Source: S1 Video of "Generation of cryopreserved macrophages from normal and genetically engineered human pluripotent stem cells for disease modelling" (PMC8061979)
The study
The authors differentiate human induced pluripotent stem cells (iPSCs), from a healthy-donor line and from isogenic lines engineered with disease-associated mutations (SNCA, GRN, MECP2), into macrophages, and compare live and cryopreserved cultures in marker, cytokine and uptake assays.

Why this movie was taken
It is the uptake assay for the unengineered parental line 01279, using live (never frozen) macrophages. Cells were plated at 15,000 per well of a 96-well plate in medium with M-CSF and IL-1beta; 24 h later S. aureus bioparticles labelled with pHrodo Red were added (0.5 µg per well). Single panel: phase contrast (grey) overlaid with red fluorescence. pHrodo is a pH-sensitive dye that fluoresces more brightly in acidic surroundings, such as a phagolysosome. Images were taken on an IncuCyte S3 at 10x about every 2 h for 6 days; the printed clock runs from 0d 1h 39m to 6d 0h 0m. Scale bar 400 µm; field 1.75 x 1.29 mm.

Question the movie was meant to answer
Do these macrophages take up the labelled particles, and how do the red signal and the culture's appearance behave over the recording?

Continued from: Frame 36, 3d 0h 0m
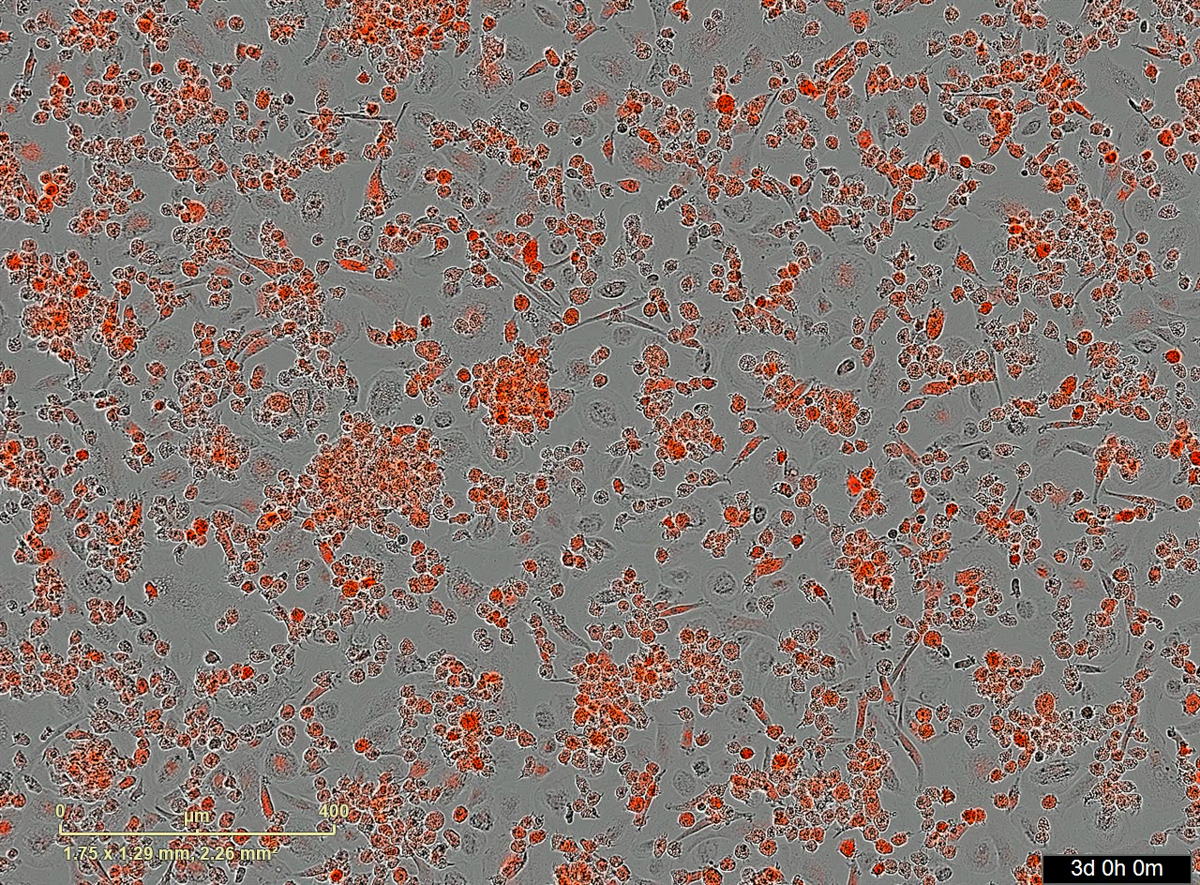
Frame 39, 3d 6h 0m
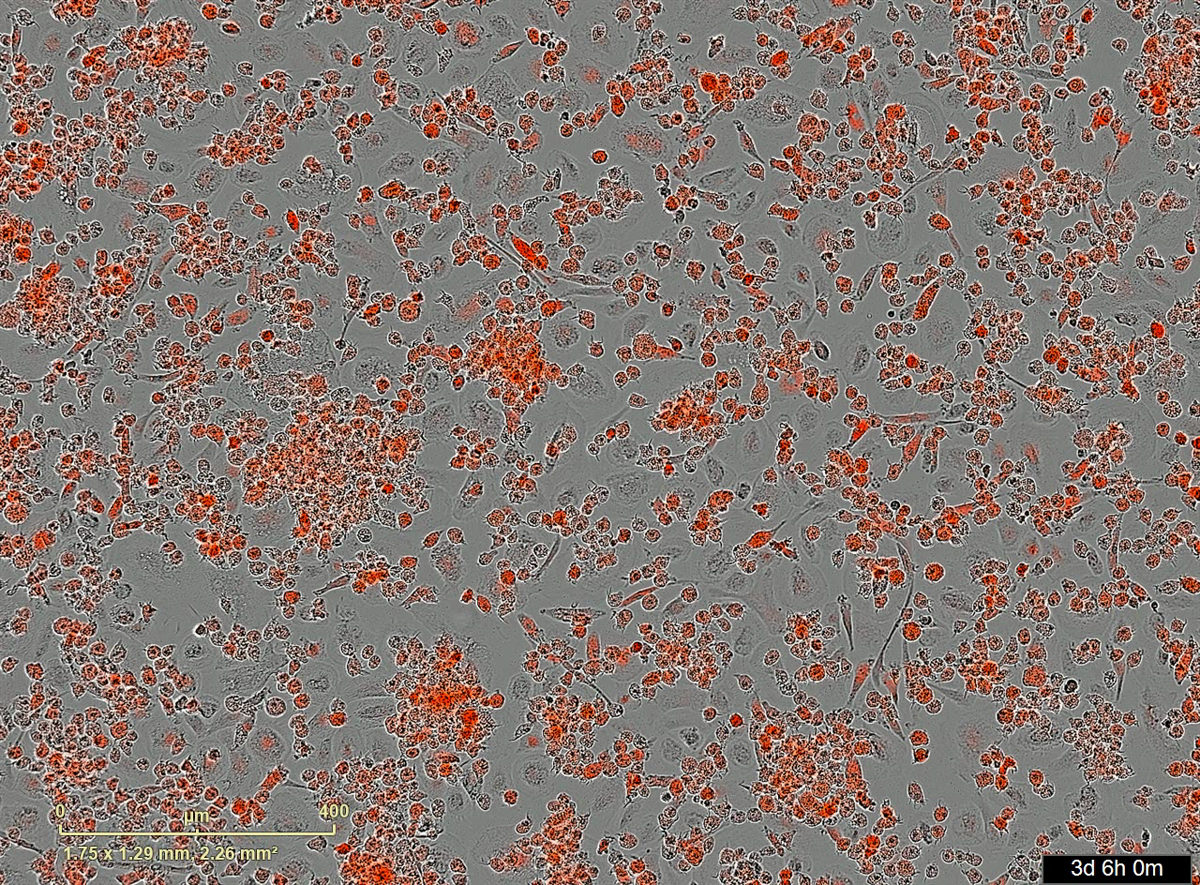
The macrophages keep exchanging members between groups, and their apparent pHrodo brightness partly follows how tightly they pack. From 72 to 78 h the large aggregate on the left side of the field takes in or meets a small neighbouring group by about 74 h, becomes irregular, then spreads by 78 h into a broader, looser patch with a paler interior. In the lower centre, the lobes break up into smaller groups, while cells just to their left draw into a dense mound from about 74 h whose core is bright by 78 h. These opposite changes fit stacking and unstacking better than a local shift in acidification, though the movie cannot exclude the latter.

Some released cells may have joined the new mound, but individuals cannot be followed. Beside the large aggregate, a broad granular cell is uncovered at about 74 h and partly covered again by 78 h, again consistent with mobile cells crossing a stationary layer. Across the culture, pHrodo shows no clear trend and there is no mass death.

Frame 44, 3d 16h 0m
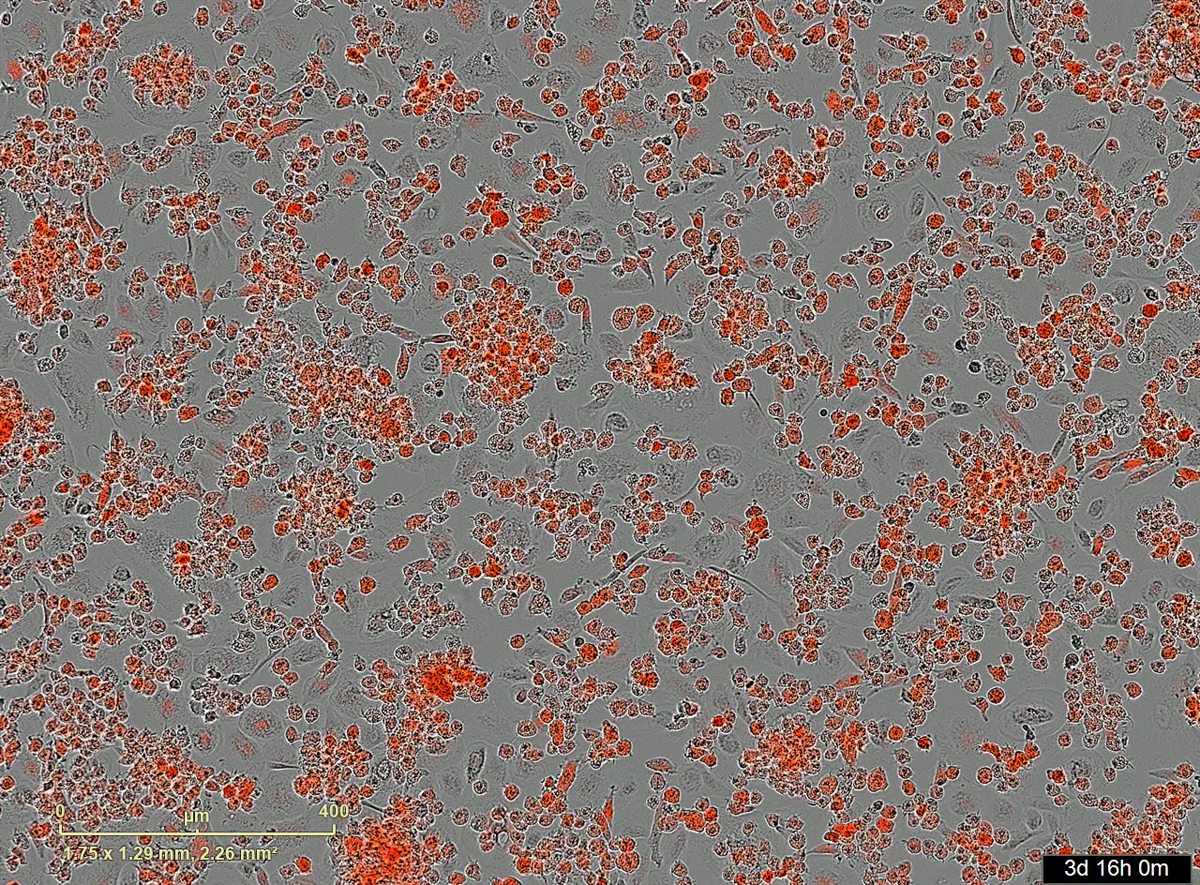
The macrophages still hold acidic cargo while their groups split and form in parallel. From 78 to 88 h the large aggregate on the left side of the field becomes lobed by about 82 h, spreads loosely by 84 to 86 h, then separates by 88 h into a dense band and a smaller mound below it. Its cells therefore part into new groups rather than simply dispersing, probably because local adhesion re-forms as they crawl.

On the right side of the field, scattered cells gather from about 84 h into a dense mound by 88 h. The mound near the field centre, present since 72 h, instead persists and broadens, its cells still separately outlined, which argues against fusion into giant cells. Some groups thus last at least 16 h while others turn over within a few hours.

Broad, dim cells remain attached between groups. pHrodo shows no clear overall trend, the medium stays dark and there is no mass death, so cargo retention and replacement remain unresolved.

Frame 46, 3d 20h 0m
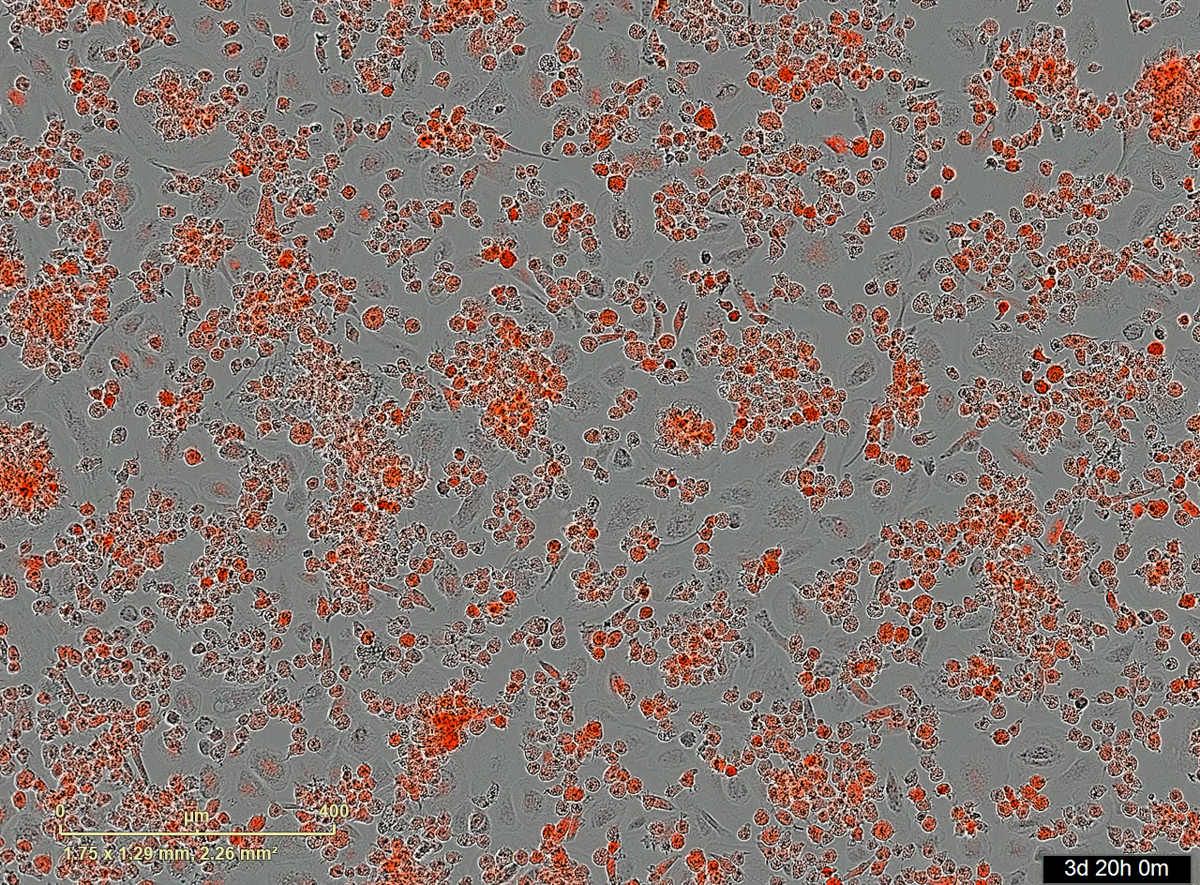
The macrophages are rejoining groups that had only just separated, while their acidic cargo persists. On the left side of the field, the dense band and the smaller mound below it merge again by 90 h. By 92 h they form a long, continuous strand that also meets the group above. The split at 88 h was therefore only temporary, as expected if contacts re-form whenever crawling cells meet. The strand's upper cells look paler than its lower ones, perhaps because they are less stacked or less loaded.

On the right side, the mound assembled by 88 h has already loosened at 90 h and drawn out into a chain by 92 h. Just right of the central mound, a ragged small group rounds up over the same 4 h. The central mound itself persists but becomes uneven.

The whole field shifts slightly, so shared displacement is not migration. pHrodo shows no clear overall change, the medium stays dark, and broad cells remain attached, with no sign of mass death.

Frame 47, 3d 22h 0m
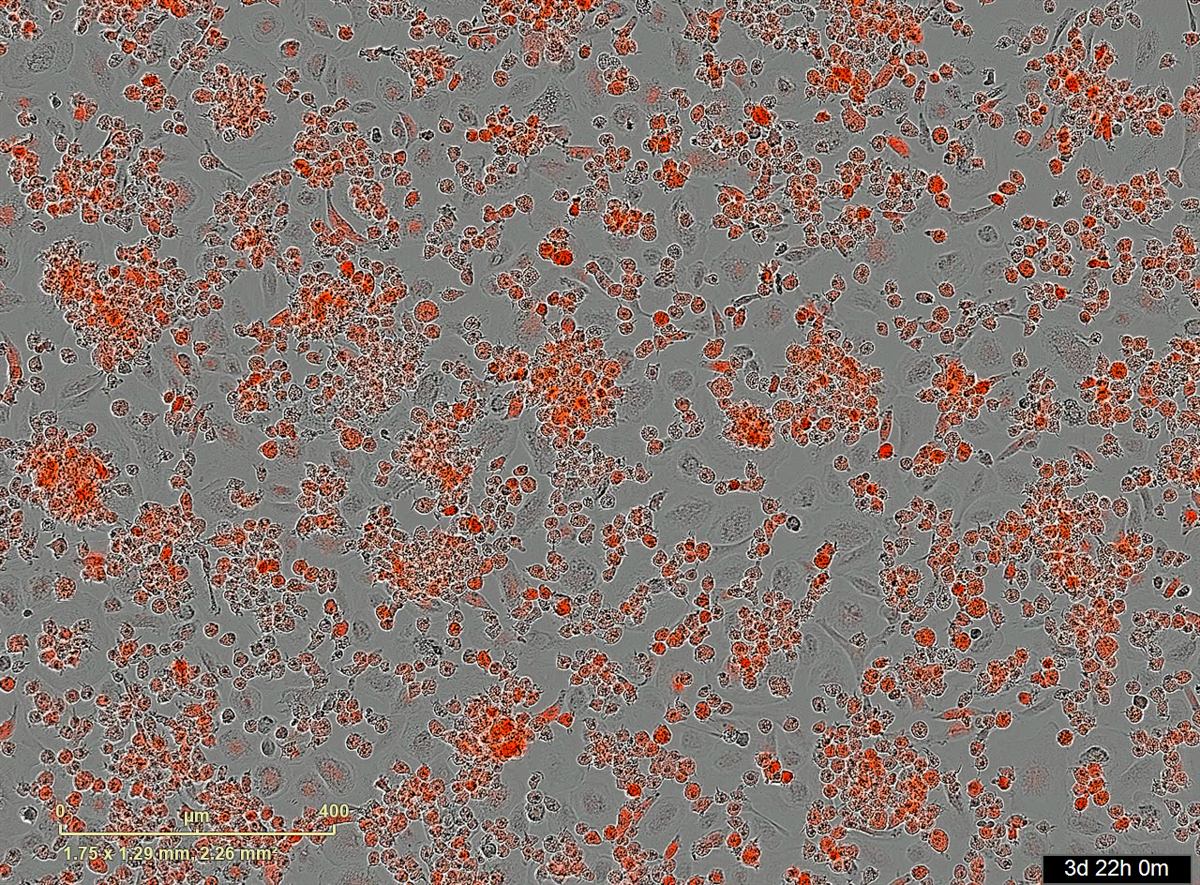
The macrophages are breaking up the strand they formed only 2 h earlier, while their acidic cargo persists. After allowing for a shift of the whole field, the strand on the left side has parted into an upper group, a smaller middle one and a lower group that rounds into a mound. Its continuity was therefore brief, as expected if adhesion between crawling cells is weak and local. Cells in its upper pale section stay densely packed yet dim, so lower cargo loading probably contributes, not just less stacking, though focus could too.

Elsewhere, the small group that had rounded up just right of the central mound now touches its larger neighbour, which has drawn in more tightly. The chain farther right condenses into a compact knot with a separate small group below. The central mound persists.

Across the culture, pHrodo shows no clear change, the medium stays dark, and broad cells remain attached, with no mass death.

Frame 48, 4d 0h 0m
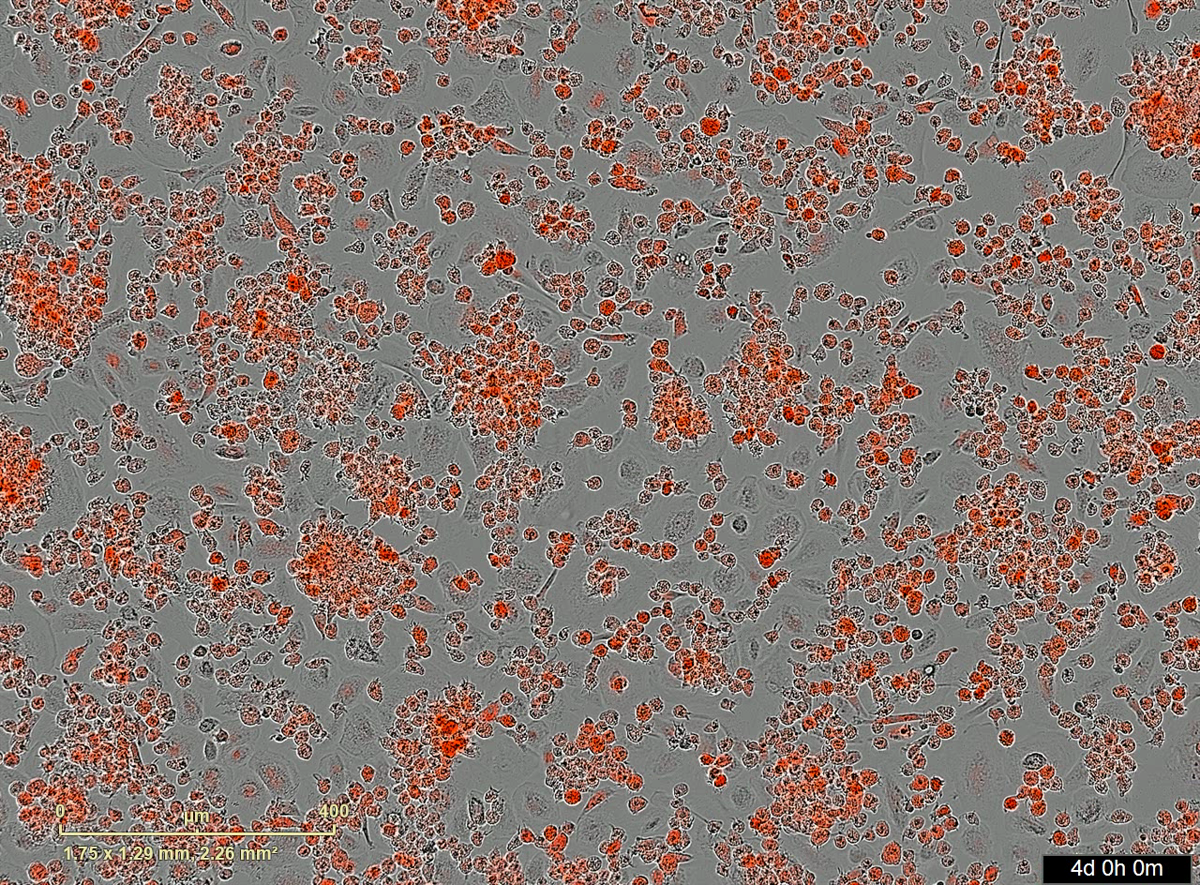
The macrophages are tightening some groups while loosening others, still holding their acidic cargo at four days. Once the large sideways shift of the whole field is discounted, the lowest remnant of the former strand has drawn into a denser, rounder mound, and the middle remnant stays separate from it. The upper remnant loosens at its lower edge, where pale cells spread out beside their neighbours. Many of these are now individually outlined yet still dim, which strengthens the case for low cargo loading or weaker acidification over focus or stacking.

Just right of the central mound, the two groups that touched at 3d 22h have a gap between them again, so that contact was as brief as the strand's. The central mound itself persists. The dense mound now at the upper right edge probably moved into view with the shift, rather than assembling within 2 h.

Across the culture, pHrodo shows no clear change, the medium stays dark, and broad, dim cells remain spread, with no mass death.

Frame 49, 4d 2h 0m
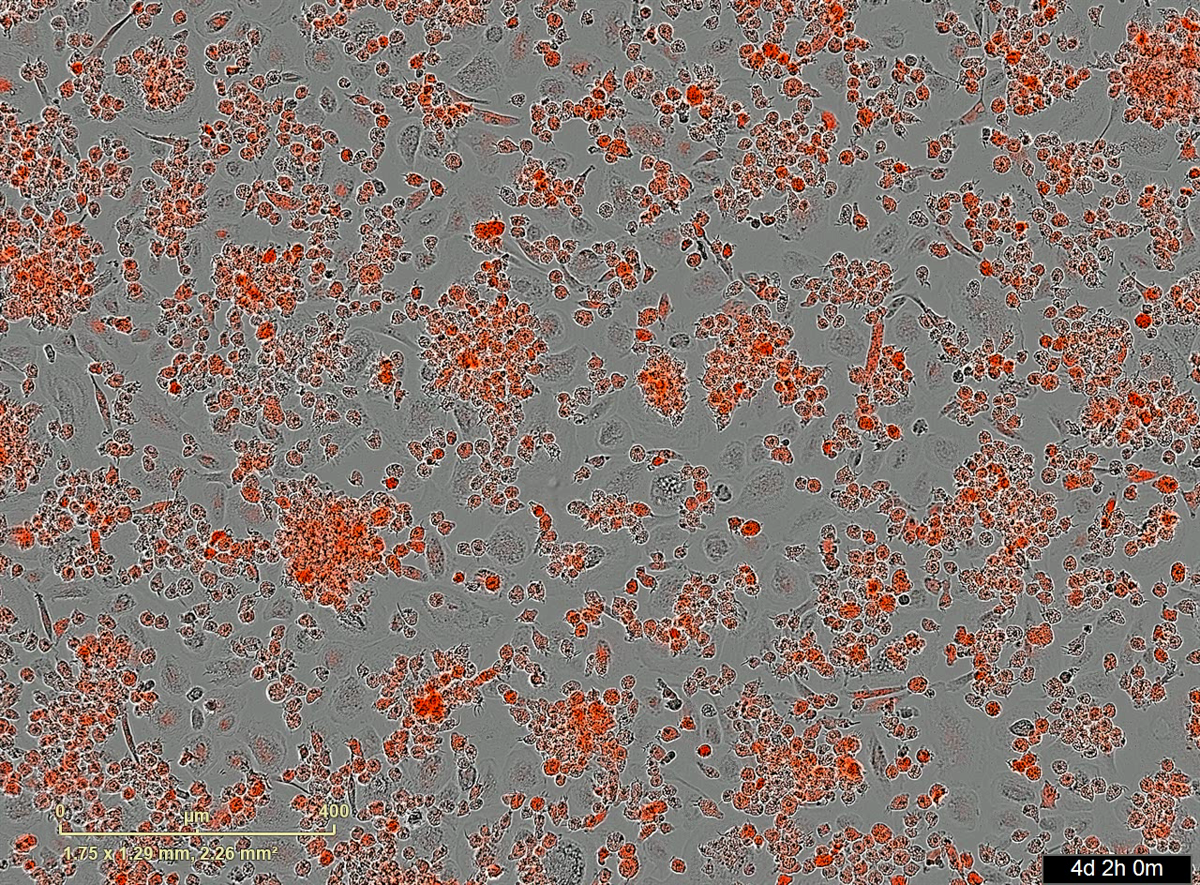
The macrophages re-form a contact that broke hours earlier, while one broad cell abruptly becomes vacuolated. After allowing for the field's shift, the former strand's middle remnant has gone from its place above the lower mound, leaving open plastic and thin cells. That mound is now taller and denser, so it has probably absorbed many of those cells, though some may have scattered. In the lower centre, a loose group also broadens and packs into a mound. Just right of the central mound, the two neighbours stay separate.

Between these groups, a broad, granular cell now holds distinct, phase-bright vesicles around its centre. They lack clear pHrodo signal, so they are probably macropinosomes, swollen endosomes or lipid droplets rather than acidic, particle-filled phagosomes. M-CSF is known to stimulate macropinocytosis. Focus may sharpen them, but neighbouring broad cells show no matching change.

The upper remnant's pale cells remain dim. Elsewhere pHrodo shows no clear trend, with no mass death.

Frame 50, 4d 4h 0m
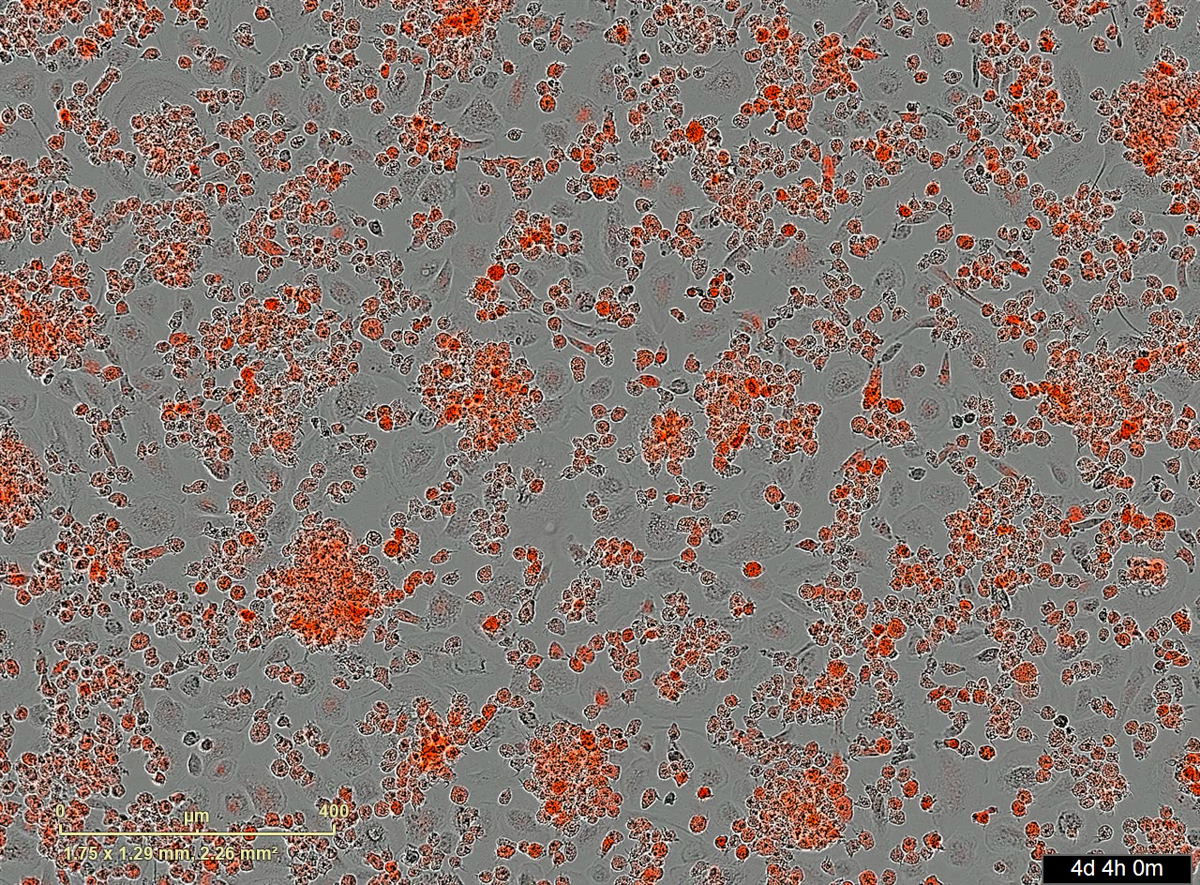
The macrophages keep sorting between tight mounds and loose neighbours, and the vacuolated broad cell has reverted. After allowing for another shift of the field, that cell sits in its expected place, still spread and granular, but the distinct phase-bright vesicles are gone. If they were real, they probably shrank or fused within 2 h, which suits macropinosomes or swollen endosomes better than lipid droplets; a focus change could also explain it.

The central mound rounds up as the trail of cells below it separates, leaving a small detached cluster. The former strand's upper remnant does the opposite, opening from a bright, packed core into a loose patch that includes the pale cells. Toward the lower right, a loose group packs into a dense mound. The large mound from the strand stays compact, and the two neighbours just right of centre remain apart.

pHrodo persists in mounds and scattered cells without a clear overall trend, so acidic cargo is still held, with no mass death.

